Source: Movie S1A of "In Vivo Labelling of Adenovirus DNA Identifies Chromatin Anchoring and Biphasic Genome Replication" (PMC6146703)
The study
The authors tag adenovirus genomes with the ANCHOR3 system to follow viral DNA in living cells. The fluorescent protein OR3-GFP is designed to bind and oligomerize on a short Anch DNA sequence inserted in the viral genome. A second, independent reporter, mCherry-TAF-Iβ, is recruited to incoming genomes through the viral protein VII.

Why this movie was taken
It is the mock-infected (no virus) control of a set of three; the other two use virus without or with the Anch sequence. It shows human U2OS cells stably expressing mCherry-TAF-Iβ and transiently transfected with OR3-GFP. Left panel: OR3-GFP (green). Middle: mCherry-TAF-Iβ (magenta). Right: overlay. Spinning-disk confocal, single optical section, one frame every 3 s, taken about 3 h after mock infection; raw data. The printed clock runs from 00:00 to 02:00 (min:s). No scale bar is visible in the frames seen.

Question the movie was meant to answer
How are the two reporters distributed in a living cell without virus, and does either distribution change during the recording?

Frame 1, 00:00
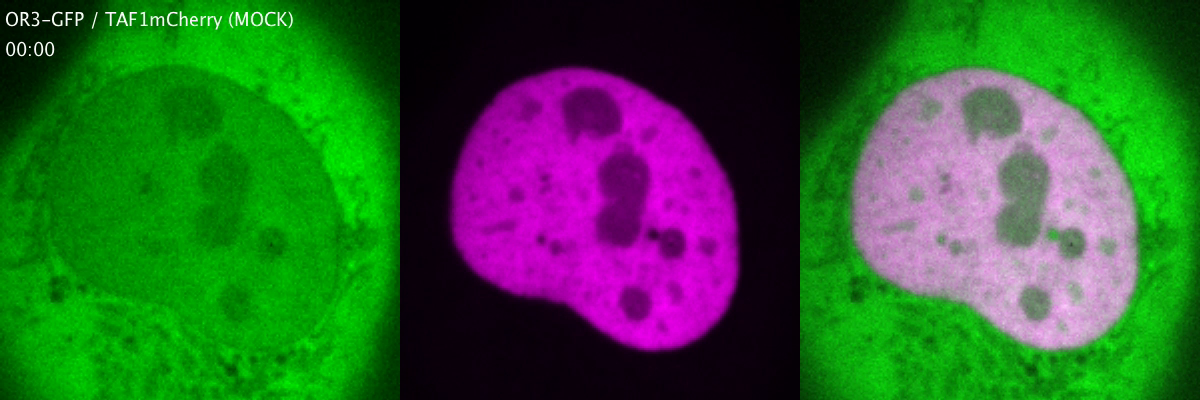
This human U2OS cell is in interphase and carries two reporters that have no viral genome to bind. OR3-GFP is built to load onto and oligomerize along an Anch sequence, so a tagged adenovirus genome would gather many copies into a bright spot. TAF-Iβ (also called SET) is a host histone chaperone that binds the viral core protein VII, so it would mark incoming genomes that still carry VII. This mock cell asks whether either reporter forms spots on its own.

Neither does so in this optical section. OR3-GFP is diffuse and stronger in the cytoplasm than in the nucleus, probably because it has no strong nuclear import signal, though enough enters to meet a nuclear target. Small dim cytoplasmic patches are probably organelles that exclude it. mCherry-TAF-Iβ is almost wholly nuclear, filling the nucleoplasm with a fine mottling that may reflect chromatin density.

Both reporters are reduced in the large rounded bodies, most likely nucleoli, whose dense RNA–protein content limits entry or offers few binding partners. TAF-Iβ is also depleted from smaller bodies, some of which keep near-nucleoplasmic OR3-GFP; these may be other nuclear bodies, but no marker identifies them. The smooth, intact nuclear outline suggests a healthy cell.

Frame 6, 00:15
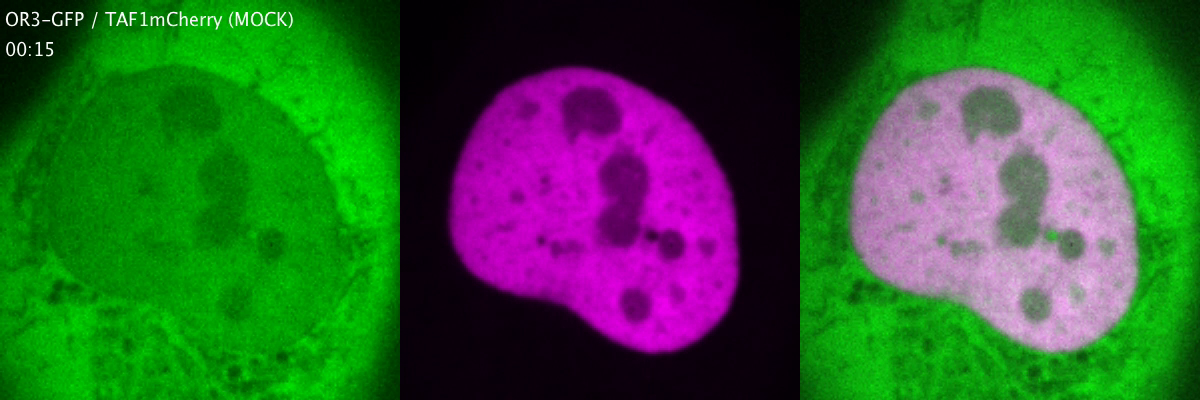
Neither reporter gathers into new spots over these 15 s, and the nuclear–cytoplasmic balance of each holds. A soluble protein typically diffuses across a nucleus in seconds, so this steadiness probably reflects constant exchange with no strong local binding site, rather than immobile molecules. The spot-like point beside the small nucleolus in the overlay is a gap in TAF-Iβ: OR3-GFP alone shows no enrichment there, so it does not mark a genome-like assembly.

The cytoplasm is more active. The OR3-GFP-excluding patches near the nuclear envelope shift and change shape from frame to frame, as expected of mitochondria or vesicles moving in a living cell, though they are unlabelled.

The nucleoli keep their shape and position, while a thin TAF-Iβ-poor streak on the opposite side of the nucleus fades and the small gaps near it become a broader patch. Local chromatin motion could do this, but so could a slight shift of the nucleus through the single optical section.

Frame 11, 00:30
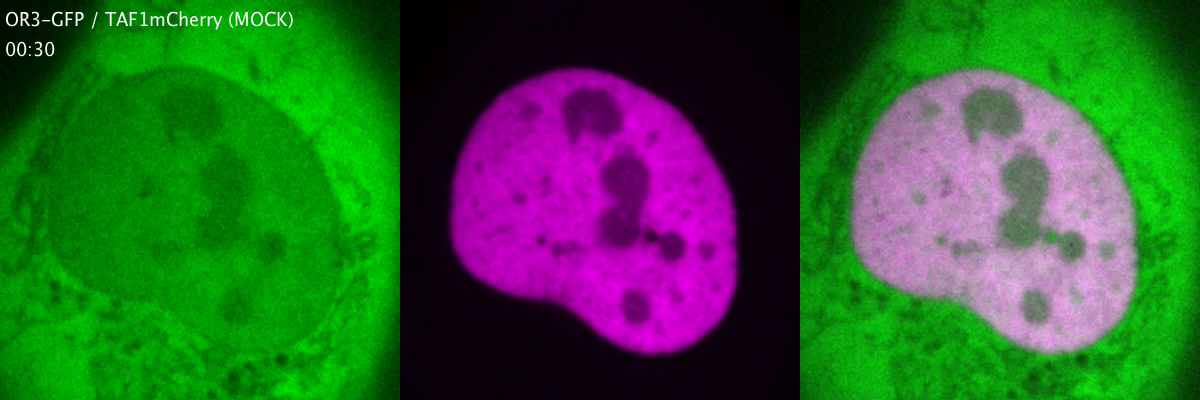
The nucleus remains at steady state: neither reporter forms a new spot, OR3-GFP fills both compartments but stays somewhat denser in the cytoplasm, and TAF-Iβ stays nuclear. Thirty seconds without clustering supports the view that OR3-GFP does not readily self-assemble at this expression level without its Anch target. The TAF-Iβ-poor points beside the small nucleolus persist almost in place, and OR3-GFP there is at most marginally above the surrounding nucleoplasm, so they still look like small bodies or gaps rather than reporter assemblies. Their stability fits slow, confined motion within chromatin.

The cytoplasm keeps rearranging. Along the nuclear flank beside that nucleolus, OR3-GFP-excluding threads and curled shapes bend and change apparent length from frame to frame, while a round body below the nucleus barely moves. The thread-like forms favour mitochondria and the round one a vesicle or lipid droplet, although movement through the optical section could also alter their outlines.

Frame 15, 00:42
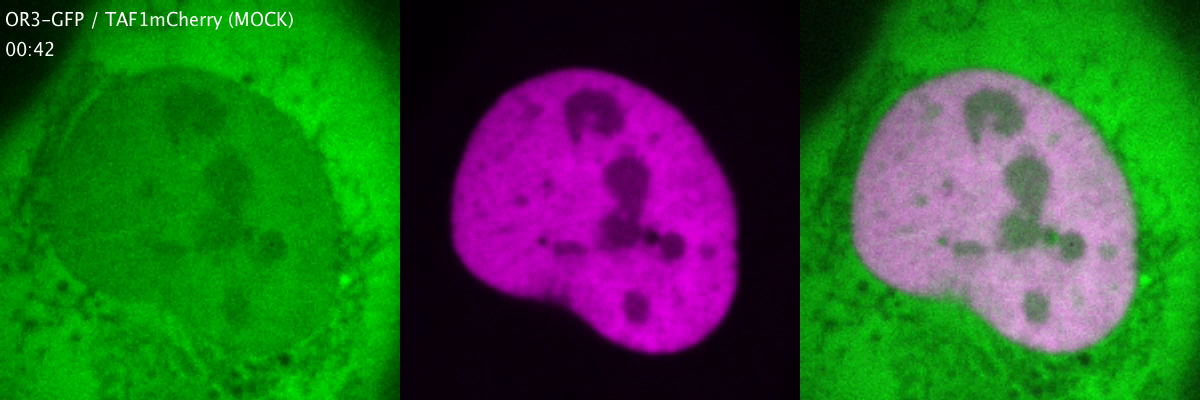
Neither reporter builds a genome-like spot inside the nucleus, but a small, bright OR3-GFP point appears in the cytoplasm just outside the nuclear envelope, on the flank beside the small nucleolus. It is absent at 00:30, present at 00:33 and brighter by 00:42. It lies among OR3-GFP-excluding organelles and has no TAF-Iβ partner. With no virus present, it is probably a small protein aggregate or an autofluorescent lysosome moving into the section; later frames must show whether it lasts.

The larger nucleoli change outline gradually: TAF-Iβ-rich nucleoplasm cuts deeper into the upper one, the lower lobe of the paired nucleolus becomes less rounded, and the lowest nucleolus shrinks in section. The TAF-Iβ border at the nuclear indentation also softens, so a slight tilt or axial shift of the nucleus explains this better than nucleolar remodelling.

The TAF-Iβ-poor body beside the small nucleolus now starts to lose OR3-GFP too, from about the nucleoplasmic level to roughly four fifths of it. The dark pinpoint inside the small nucleolus is a fixed camera defect, not a nucleolar cavity. Above the nucleus, an elongated organelle profile disappears while a compact one becomes clearer against the envelope, though these need not be the same organelle.

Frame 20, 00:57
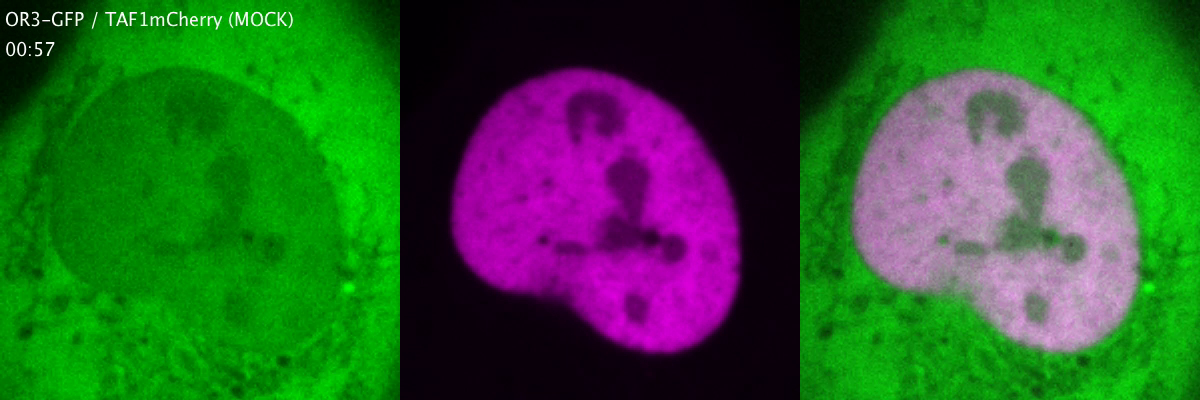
The bright OR3-GFP point outside the nuclear envelope persists for these 15 s, so it is a real cytoplasmic object rather than detector noise. It makes only a short displacement along the nuclear flank and still has no TAF-Iβ partner. A small aggregate or autofluorescent lysosome remains likely, and confined motion would suit either. Inside the nucleus, neither reporter gathers into a comparable spot.

The TAF-Iβ-poor body between the paired and small nucleoli now also excludes OR3-GFP, whereas earlier it held near-nucleoplasmic levels. That further weakens any resemblance to a reporter assembly, although the section may now cross a different part of the body or a neighbouring one.

The lower lobe of the paired nucleolus flattens progressively into a wedge, the lowest nucleolus looks smaller, and the TAF-Iβ border at the nuclear indentation blurs further. Such coordinated changes across separate structures strengthen the case for a slight tilt or axial drift of the nucleus rather than nucleolar remodelling.

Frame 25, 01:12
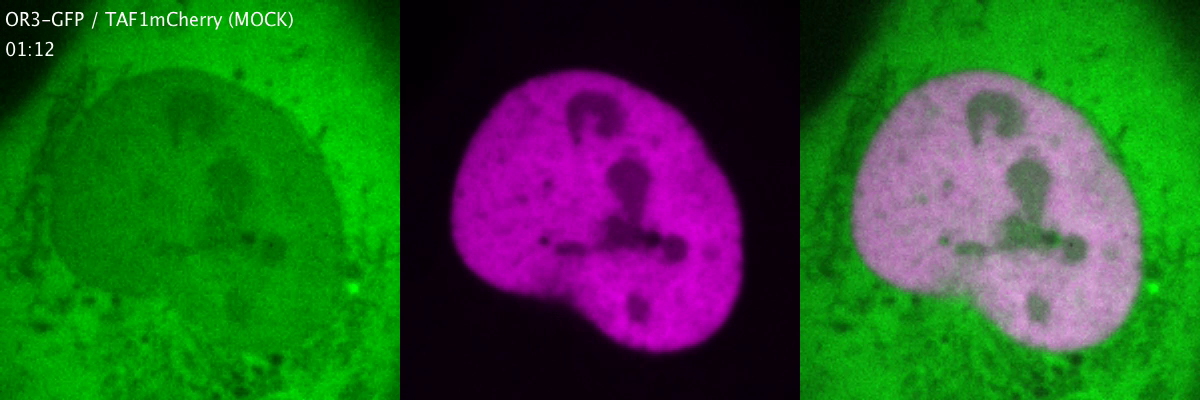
The nucleus stays at steady state, and past the halfway point of the recording neither reporter has formed a lasting, genome-like spot inside it. OR3-GFP remains somewhat denser in the cytoplasm and TAF-Iβ nuclear. The nucleoli and the body that excludes both reporters largely keep their arrangement, so the earlier drift of the nucleus through the optical section appears to have slowed. This also argues against ongoing nucleolar remodelling.

At 01:03 alone, OR3-GFP forms a faintly brighter rim in the TAF-Iβ-poor gap between that body and the small nucleolus. It is gone 3 s later, so it is not a stable assembly; it may be a glimpse of OR3-GFP-rich cytoplasm in a fold of the nuclear envelope, or noise.

The bright OR3-GFP point outside the envelope persists, still without TAF-Iβ. It moves slightly outward while the neighbouring nuclear edge also bulges a little in that direction, so nearby cytoplasm and nucleus may be shifting together. Such slow, confined movement gives no sign of a motor-driven run, and still fits an aggregate or lysosome.

Below the nucleus, OR3-GFP-excluding organelles rearrange and some come to lie close together, probably normal organelle motion partly seen as movement through the section.

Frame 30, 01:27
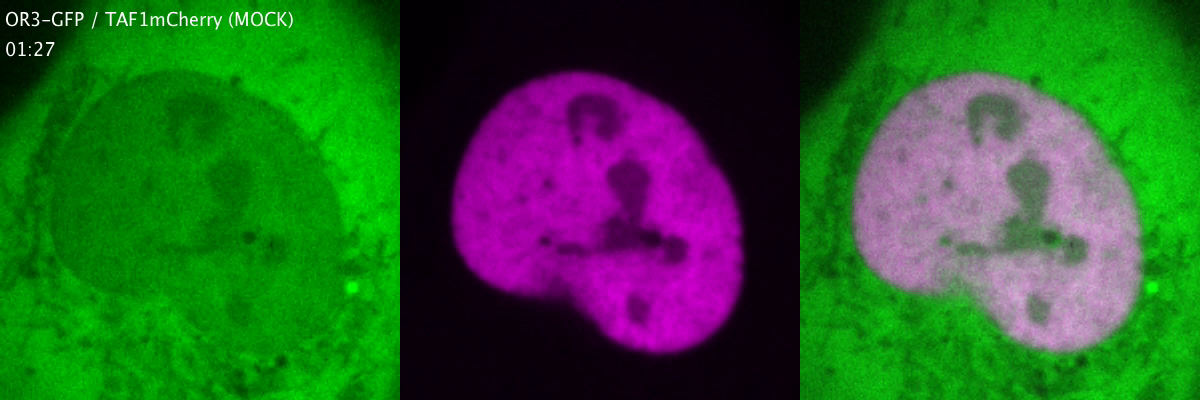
Neither reporter finds anything to assemble on in the nucleus: OR3-GFP and TAF-Iβ keep their compartments for another 15 s, with no genome-like spot. The absence of lasting clusters now spans nearly a minute and a half in this section.

The bright OR3-GFP point outside the envelope barely moves and still lacks TAF-Iβ, so its earlier outward shift did not continue. It does look broader and brighter, mostly between 01:15 and 01:24, while the rest of the cell does not brighten. The simplest reading is an aggregate or autofluorescent lysosome coming further into the section; because its centre is saturated, growth cannot be judged.

The main nucleoli hold their arrangement, but the small one loses some of its roundness, the faint TAF-Iβ-poor patch beside it thins, and the lowest one has a still smaller section. These changes suggest that slight drift through the optical section continues, rather than nucleolar fusion or growth.

In the cytoplasm below the nucleus, the round OR3-GFP-excluding body stays in place beside a persistent cluster of smaller organelles, which shift and blur among themselves. They probably include vesicles and mitochondria jostling in a crowded region; fusion cannot be judged without a marker.

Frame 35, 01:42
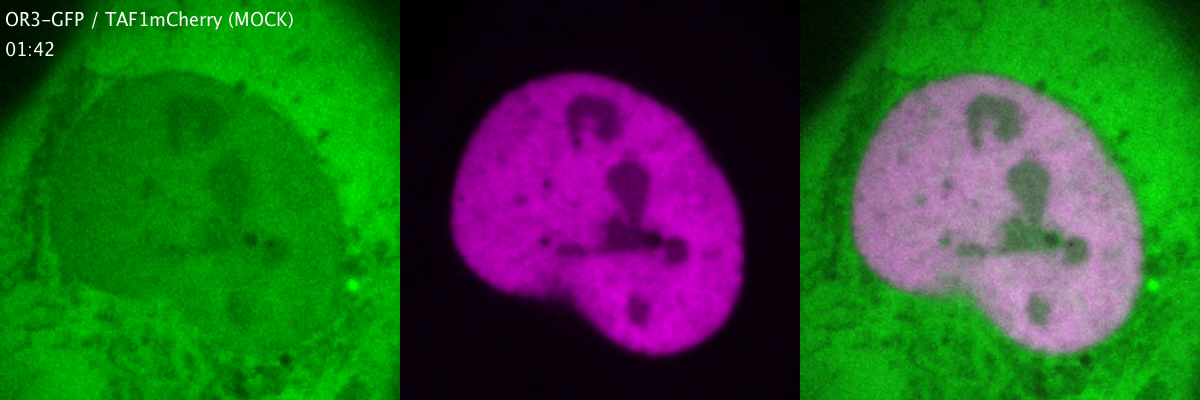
The nucleus remains in its uninfected steady state: OR3-GFP stays somewhat denser in the cytoplasm, TAF-Iβ stays nuclear, and neither forms a genome-like spot inside it.

The small nucleolus regains a rounder outline, and the faint TAF-Iβ-poor patch between it and the nuclear edge, which had faded, becomes better defined over the second half of this interval. The TAF-Iβ border at the nuclear indentation also sharpens, most clearly at 01:39, and the lowest nucleolus widens slightly in section. Reversal of several earlier changes together fits a small back-shift of the nucleus through the optical section, and makes one-way nucleolar growth or fusion less likely. The reversal is brief and partial: the section does not return to its starting appearance. The body beside the small nucleolus still excludes both reporters.

The bright OR3-GFP point stays within a short distance of the envelope and still lacks TAF-Iβ. About a minute of confined persistence remains compatible with an aggregate or lysosome. Around it and below the nucleus, OR3-GFP-excluding profiles keep changing, including a dark profile that becomes clearer between the point and the small nucleolus's flank of the envelope, probably as organelles move into and out of the section.

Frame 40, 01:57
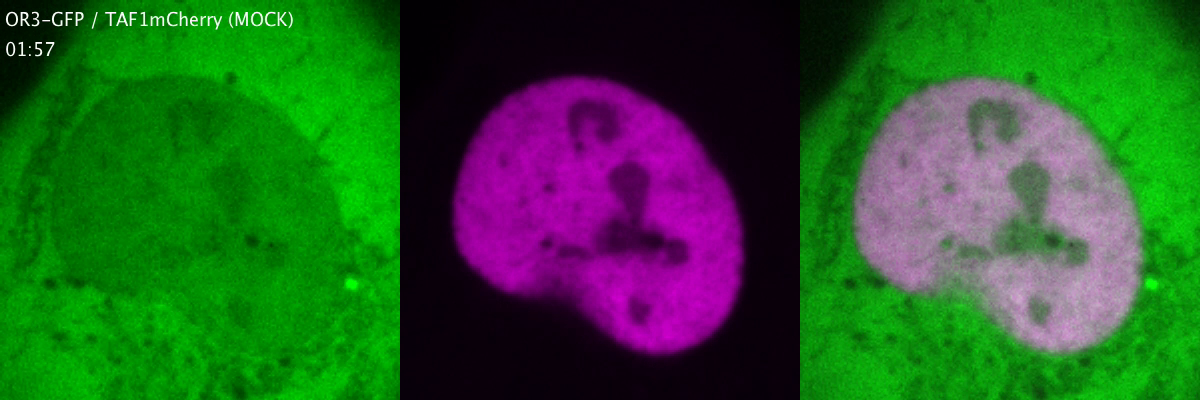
The reporters end this interval in the compartments where they began: OR3-GFP is diffuse and somewhat denser in the cytoplasm, TAF-Iβ is nuclear, and neither gathers into a genome-like nuclear spot. In this cell and section, nearly two minutes without lasting clusters fits reporters that lack a viral target. Steady images cannot show how fast individual molecules exchange. Both signals have dimmed, TAF-Iβ most, as photobleaching plus loss of focal position would cause.

The section through the nucleus, however, now moves further from its starting appearance than at any earlier time. The faint TAF-Iβ-poor patch beside the small nucleolus fades again, the lowest nucleolus shrinks, and the border at the nuclear indentation blurs. The lower lobe of the paired nucleolus spreads and loses more TAF-Iβ, yet OR3-GFP there rises toward the nucleoplasmic level while the upper lobe still excludes it. A nucleolus should keep excluding both, so the section is probably leaving this lobe and meeting cytoplasm in a fold of the nuclear surface. Renewed axial movement or tilt explains these changes better than nucleolar remodelling.

The saturated OR3-GFP point outside the envelope persists, confined and without TAF-Iβ, and broadens again after a brief narrowing. It is still probably an aggregate or lysosome, and shows that a bright OR3-GFP point alone does not identify a viral genome. Nearby, a round OR3-GFP-excluding organelle sits more distinctly against the top of the envelope.

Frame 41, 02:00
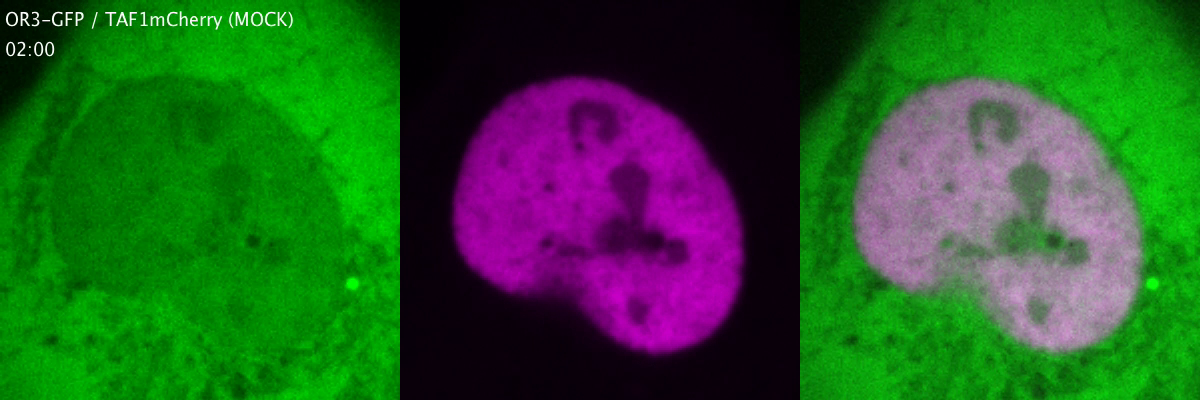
The uninfected cell keeps its reporter distribution in these last 3 s: OR3-GFP remains diffuse and somewhat denser in the cytoplasm, TAF-Iβ fills the nucleoplasm, and neither forms a genome-like nuclear spot. The nucleoli and the body excluding both reporters keep their arrangement. The nuclear outline at the indentation and the TAF-Iβ-poor wedge blur slightly more, so the slow axial drift probably continues; nothing suggests remodelling.

The OR3-GFP point outside the envelope looks rounder but no smaller than at 01:57, still without TAF-Iβ. Its centre is saturated, so a gradual brightening or movement into the section cannot be told from growth. The round OR3-GFP-excluding organelle against the top of the envelope is no longer distinct, probably because it moved out of the section.

For this cell and section, both reporters keep a stable baseline distribution over two minutes while cytoplasmic organelles move around them. The lone cytoplasmic point means that a virus-dependent signal is best judged by nuclear location, number of spots, and TAF-Iβ overlap where VII remains. Whether spots require the Anch sequence must come from the two infected movies.

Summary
This uninfected, interphase U2OS cell carries two soluble reporters and no viral DNA. OR3-GFP is designed to oligomerize on Anch DNA, and mCherry-TAF-Iβ is a histone chaperone that is recruited to incoming genomes through protein VII. With neither target present, OR3-GFP stays diffuse in both compartments and somewhat denser in the cytoplasm, while TAF-Iβ fills the nucleoplasm and is reduced in the probable nucleoli. These distributions hold from 00:00 to 02:00, probably because molecules keep exchanging without a strong local binding site, although exchange was not measured. Both signals dim gradually, nucleoplasmic TAF-Iβ by about a fifth, as bleaching plus focal drift would cause.

The surroundings are less static. OR3-GFP-excluding organelles, probably mitochondria and vesicles, rearrange throughout. A bright OR3-GFP-channel point appears at 00:33 and stays just outside the nuclear envelope to the end, without TAF-Iβ. The nucleolar sections change outline: the upper one opens into a C shape, the paired one becomes a wedge by 01:12, and the lowest one shrinks to less than half its section. A brief, partial reversal near 01:39 and blurring at the nuclear indentation favour a net tilt or axial drift of the nucleus over remodelling. The drift is greatest at the end.

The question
The movie answers clearly for this cell and optical section, but only partly for uninfected cells in general. Nucleoplasmic OR3-GFP is about three quarters as bright as the densest nearby cytoplasm and nearly equal to the cytoplasm below the nucleus; TAF-Iβ is nuclear and depleted from nucleoli and smaller bodies. Frames 00:00, 00:30, 01:12, 01:42 and 02:00 show the same compartments and no genome-like nuclear spot. The local changes are shifting TAF-Iβ-poor outlines, probably from drift, and the cytoplasmic point (00:33 to 02:00), so OR3-GFP-channel points are not wholly absent without virus.

The two companion movies set the contrast, one cell each. With Anch virus, about 25 to 35 OR3-GFP spots line the nuclear edge. With virus lacking Anch, TAF-Iβ forms dozens of spots but OR3-GFP does not follow them, although a few unpaired OR3-GFP-channel points occur, some inside the nucleus. In both infected cells the diffuse GFP-channel signal is stronger in the nucleus, so the cytoplasmic excess here should not be taken as a fixed baseline; those viruses may add GFP of their own. One mock cell, one plane and two minutes cannot give the frequency of stray points or exclude spots elsewhere.

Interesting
First, the persistent cytoplasmic point could be an OR3-GFP aggregate or an autofluorescent lysosome. Its persistence is certain; its identity and any growth are not, because it saturates. Imaging untransfected cells, adding a lysosome dye and bleaching the point would separate these, and scoring many mock cells would give the false-positive rate.

Second, the TAF-Iβ-poor body between the paired and small nucleoli, and the neighbouring wedge, may not be nucleolar. The body lacks TAF-Iβ from the start, holds OR3-GFP at the nucleoplasmic level until about 00:33, then excludes it more strongly than the nucleoli do. The wedge does the opposite, losing TAF-Iβ while regaining OR3-GFP toward 02:00. A fold of the nuclear envelope holding cytoplasm and an organelle could explain both; in other cells such invaginations have a cytoplasmic core and often touch nucleoli [PMC9243388]. A dense nuclear body, for the first, remains possible. Confidence in the changes is high, in the fold low to moderate. Lamin and membrane markers with fast z-stacks, plus coilin, PML and SC35, would decide.

Third, the upper nucleolus shows a C-shaped section enclosing TAF-Iβ-containing material, perhaps a channel of nucleoplasm entering it. Confidence is moderate, since drift probably reveals this shape. Three-dimensional imaging with DNA and fibrillarin or nucleophosmin markers would test it.

